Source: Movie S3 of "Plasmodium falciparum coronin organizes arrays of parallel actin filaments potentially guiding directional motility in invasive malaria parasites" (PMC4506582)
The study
The authors purify the N-terminal beta-propeller fragment (residues 1-388, PfCor-N) of coronin from the malaria parasite Plasmodium falciparum and test how it interacts with actin filaments and with phospholipids; they also locate the protein in blood-stage parasites.

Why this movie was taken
It is a test-tube assay with purified proteins, no cells. Rabbit skeletal muscle actin, part of it labelled with Oregon Green (grey/white here), polymerises in a flow chamber in the presence of PfCor-N (0.1 µM in the matching figure) and is imaged by TIRF microscopy, which shows fluorescence close to the glass surface. Brightness reports labelled actin; PfCor-N itself is not labelled. Actin filaments are polar and elongate mainly at the barbed end. This is a single-panel zoomed view, one of two zooms with PfCor-N; other movies show actin alone or with fimbrin. 45 frames, printed clock 0 to 572 s, about 13 s apart (methods say 15 s). A scale bar is drawn; its length is not stated for the movie (5 µm in the matching figure).

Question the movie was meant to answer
With PfCor-N present, how do growing actin filaments become arranged relative to one another, and in which directions do their ends elongate?

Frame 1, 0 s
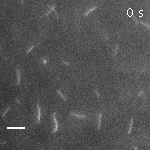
Purified muscle actin is polymerising here with unlabelled PfCor-N, the beta-propeller fragment of Plasmodium coronin. ATP-bound monomers first form small, unstable nuclei. Past that slow step, filaments lengthen by adding monomers, mostly at the fast barbed end, and all subunits point the same way, so each filament has a direction. Coronins in other organisms bind filament sides, and many bundle them. The assay asks whether this fragment alone can hold neighbouring filaments together, and whether partners then lie parallel, with barbed ends growing the same way, or antiparallel, growing in opposite directions.

At clock zero nucleation has already happened: roughly fifteen to twenty short filaments are present, most no longer than the scale bar (about 5 µm, if it matches the figure). They lie well apart at many angles, so most have no neighbour within reach to be linked to. Near the top, two faint segments meet at an angle; a chance crossing is as likely as a link. Faint, blurred filaments are probably only partly within the thin illuminated layer and still moving in solution. The compact bright spot could be an actin aggregate or a very short filament. One frame cannot show which ends are barbed, and PfCor-N binding is invisible.

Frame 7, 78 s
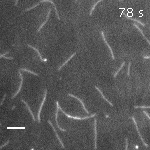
The filaments are in steady elongation, and the first lasting side-by-side association has formed. Single filaments roughly double in length over 78 s, many gaining about 4 µm (5 µm bar), or near 20 subunits per second by the printed clock. As they lengthen they sweep out more space and meet more often.

Low in the field, a longer and a shorter filament come nearly tip to tip at 26 s. By 39 s one curved line lies there, about twice as bright along its middle as at its ends, so two filaments probably overlap. It is longer than the two visible pieces together, so part of a partner had probably lain above the illuminated layer. The overlap persists to 78 s, which favours linking by PfCor-N over chance crossing, though crowding agents in the buffer could help.

The overlap gives a first polarity hint: one outer end and the nearby edge of the overlap hardly move, while the other edge and other outer end both advance about 2 µm the same way. Two parallel barbed ends would do this; sliding could contribute.

Nearby, a second bright filament was probably already a pair: by 52 s two strands lie apart, and by 78 s one touches the curved bundle's end. So some contacts seem reversible.

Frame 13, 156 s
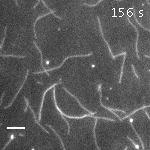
Filaments keep elongating, and tip contact now matures into side-by-side zippering. The strand that touched the curved bundle's end at 78 s joins it: by 104 s the fork has moved down along the bundle, and the bundle's formerly dim upper arm is nearly twice as bright, as expected from a second filament. Weak links along filament sides, probably by PfCor-N, would cooperate this way, though crowding remains possible.

Growth strengthens the parallel reading. The bundle's upper tip gains 4-5 µm (5 µm bar) while its opposite end and the strand's free tail advance little. The neighbouring bright filament keeps its foot fixed and extends the same way. Its brightness steps down just behind the tip, and until about 130 s that step advances with the tip, as two staggered barbed ends would. A tip lifting from the glass could also look dimmer, and whole filaments shift a little.

One central filament roughly doubles between 91 and 104 s, far too fast for monomer addition. A mobile filament of about the missing length lay beside it at 91 s and has left that place by 104 s, so it probably joined end to end or with a short overlap. Many other crossings and tip contacts come and go without bundling.

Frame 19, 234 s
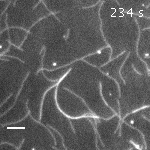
The two brightest structures now grow as one, which is the strongest evidence so far for parallel alignment. The upper ends of the curved bundle and its bright neighbour, touching at 156 s, are joined into a shared stem by 182 s, giving a Y. The stem is about three times as bright as a single filament, roughly the two arms added together. Its tip then advances smoothly, about 3 µm from 182 to 234 s (5 µm bar), or about 20 subunits per second, the single-filament rate. The fork hardly moves and the left arm's lower end stays nearly still, so the stem lengthens by barbed-end assembly, with new filament held together as it forms. The full stem brightness begins only 1-2 µm behind the tip and moves forward with it, so several barbed ends, probably from both arms, are advancing up the stem together, though each end is not resolved singly.

Lower down, the side strand zips further into the curved bundle, shortening its free tail. Another filament touches the bundle and splays, so linkage there is partial. A separate filament at the right brightens from about 182 s, probably a second overlap. PfCor-N linking fits, but crowding could assist.

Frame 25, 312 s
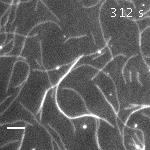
The main bundle keeps elongating at one end while recruiting filaments along its sides, which strengthens the parallel reading. The shared stem's tip adds about 5 µm in 78 s (5 µm bar), again near the single-filament rate, while its fork stays put. Bundled barbed ends are therefore probably growing together, not visibly slowed.

Zippering also spreads. A mobile filament settles against the left arm from about 286 s, leaving that arm brighter with a split lower end. The splayed strands at the curved bundle's far end close up by 273 s, the two tails below coalesce, and another tail swings free of the crossing to its right. Many weak side links, probably PfCor-N with crowding assisting, would give this behaviour.

Angle seems to matter: one filament grows about 4 µm across a long neighbour without bundling. Another filament's end, however, now lies against the stem near its tip, pointing backward; its polarity is unknown, so an antiparallel contact remains possible.

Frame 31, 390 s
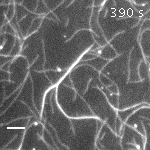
The main bundle keeps extending by assembly at one end while filaments nearby join into a looser network. The shared stem's tip advances about 4 µm in 78 s (5 µm bar), still roughly 20 subunits per second, whereas the fork and the left arm's lower end barely move. This continues to favour barbed ends growing together in parallel. The tip tapers, so the individual ends are probably staggered.

Zippering also continues: the left arm's split end is closed by 325 s. At the right, splayed strands close up by 351 s, and that bundle's tip meets a neighbouring bundle by about 377 s. By 390 s the two form a smooth bend, as if filaments had turned to lie side by side. Their polarities are unknown, so an antiparallel overlap is possible.

The backward-pointing contact at the stem stays splayed as the tip grows past, and the curved bundle's tails separate again. Links, probably through PfCor-N with crowding assisting, therefore remain partial and reversible.

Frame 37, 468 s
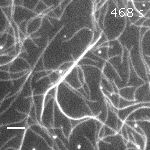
The main bundle still lengthens from the same end while filament turnover at its sides gets busier. The shared stem's tip gains about 4 µm (5 µm bar), mostly by 442 s, with little advance in the last 26 s. The tip then lies among neighbouring filaments, so it may be hindered or hard to resolve, and monomer depletion is also possible. The fork and the left arm's lower end stay nearly still, so growth remains one-directional, as expected for barbed ends lying in parallel.

The curved bundle's outer arm, nearly straight at 390 s, arches again by 416 s, and its far tail brightens, probably as overlap spreads along it. Two filaments above the stem also draw together, and a descending filament meets the stem near its tip.

The bundle at the right, closed at 351 s, frays into a fan by 442 s, again showing reversible links. At the left, a filament appears to gain 8-9 µm between 455 and 468 s, too fast for assembly. A short filament lay just beyond its end at 455 s, so the two have probably lined up. Relative polarity there is unknown.

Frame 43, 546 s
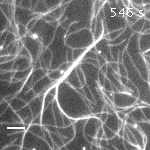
The main bundle has resumed steady growth from the same end while its sides keep gaining and shedding filaments. After the slow stretch noted at 468 s, the tip advances in small steps through every part of the interval, bending as it goes, and gains about 3.5 µm in 78 s (5 µm bar). That is about 17 subunits per second, slightly below the earlier rate. Monomer depletion therefore explains that pause poorly, since depletion would not reverse; brief hindrance among neighbours, or a tip that was hard to see, fits better.

The fork and the left arm's lower end still barely move, as expected if barbed ends lie together in parallel. The stem broadens as side filaments come to lie along it, and from about 507 s another strand peels away beside the fork.

By 533 s a strand about 7-8 µm long appears between the free end of an arched filament and the stem, closing a loop. It arrives within 13 s, so an existing filament probably settled into the illuminated layer rather than growing there.

The curved bundle's outer arm splits into two diverging strands, and the right-hand fan closes and frays again, so weak, reversible links still fit. At the left, a short bright overlap persists from 481 s between filaments whose polarities remain unknown.

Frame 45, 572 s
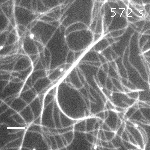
Side-by-side association is now changing the network faster than assembly, and filaments continue to zip together as the movie ends. At the left, the short overlap becomes one smooth bright bundle running into the curved filament above it, gaining about 5 µm in 26 s (5 µm bar). Assembly would add only about 1.4 µm, so existing filaments have drawn together. At the right, the frayed fan closes again, while a nearby cluster of ends becomes a tapered point. These polarities are unknown, so some antiparallel pairing remains possible.

The main bundle's tip gains about 1.5 µm in the same 26 s, the single-filament rate, so its barbed ends are still assembling at the end. It now points toward a strand above it, and dimmer strands leave its bend at an angle. The lower fork and the left arm's end stay put.

Overall, one-directional growth supports mainly parallel barbed ends in the main bundle, probably held by weak PfCor-N links. In the companion actin-alone movie, filaments at similar total length mostly cross and only rarely pair, so crowding alone is an unlikely cause, though it may assist.

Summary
Actin filaments elongate by monomer addition, and filaments that meet at shallow angles can be held side by side, probably by PfCor-N. At 0 s, fifteen to twenty short, scattered filaments had already nucleated. Single filaments then grew at about 20 subunits per second by the printed clock (5 µm bar), so encounters became more frequent. The full-view movie of the same frames prints 10 s rather than 13 s per frame, so absolute rates could be about 30% higher. The first lasting overlap formed by 39 s, and tip contacts had matured into zippering by 104-156 s. By 182 s two bright structures had joined into a Y whose shared stem, about three filaments bright, then extended from one end until 572 s, gaining about 21 µm at the single-filament rate on average, with only a brief slowing near 442-468 s. Its fork stayed almost still. The left arm roughly doubled in brightness by 325 s as a filament settled along it, while other bundles frayed and closed again, indicating weak, reversible links. By 572 s the filaments formed a dense network in which many crossings remained unbundled, and existing filaments drawing together changed its structure faster than assembly could.

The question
The movie answers largely, for the main bundle. Filaments become aligned side by side, best seen in the shared stem from 182 to 572 s. The tip advanced in one direction while the fork and the left arm's lower end barely moved. Two further signs point to parallel filaments with barbed ends growing the same way: the early overlap's leading edge advanced in the same direction as the outer tip (39-78 s), and the stem's full brightness moved forward just behind its tip (182-312 s), so several ends advanced together. In the fimbrin antiparallel movie, by contrast, growth proceeds at both ends. Single ends inside the bundle are still not resolved, and side joining also adds brightness. Polarity in the right and left bundles is unknown, so antiparallel pairing there is not excluded. In the actin-alone movie, at similar total filament length, segments brighter than about twice a single filament were nearly absent (about 0.3% of isolated length, against about 4% with PfCor-N). This supports PfCor-N as the cause, although it compares one field of each. Methylcellulose at 0.2% or more can bundle actin unaided (PMC2443286), so any crowding agent in the buffer may assist.

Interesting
1. The stem's growing end advanced at nearly the single-filament rate from 182 to 572 s. PfCor-N links therefore probably neither cap nor strongly slow barbed ends. I am moderately confident, because the leading filament may hide slower ones, although the brighter front kept pace until about 312 s. Two-colour actin pulses with single-filament tracking at several PfCor-N doses would test this.

2. The Y's fork stayed put while filaments zipped together elsewhere. Bending cost may balance weak adhesion there, or the arms may be anchored to the glass. Confidence is low. Varying PfCor-N concentration, surface tethering and crowding agent separately, and measuring fork position and angle, would distinguish these.

3. A loop roughly 7-8 µm across closes against the stem between 520 and 533 s. One side is an arched filament already present; the other appears within 13 s, too fast for growth. Two or more filaments overlapping into a ring is therefore more likely than one filament growing round, though a bent filament settling into view is possible. Confidence is moderate. Sparse labelling would show how many filaments it holds, and comparing loop frequency with and without PfCor-N would test its role.

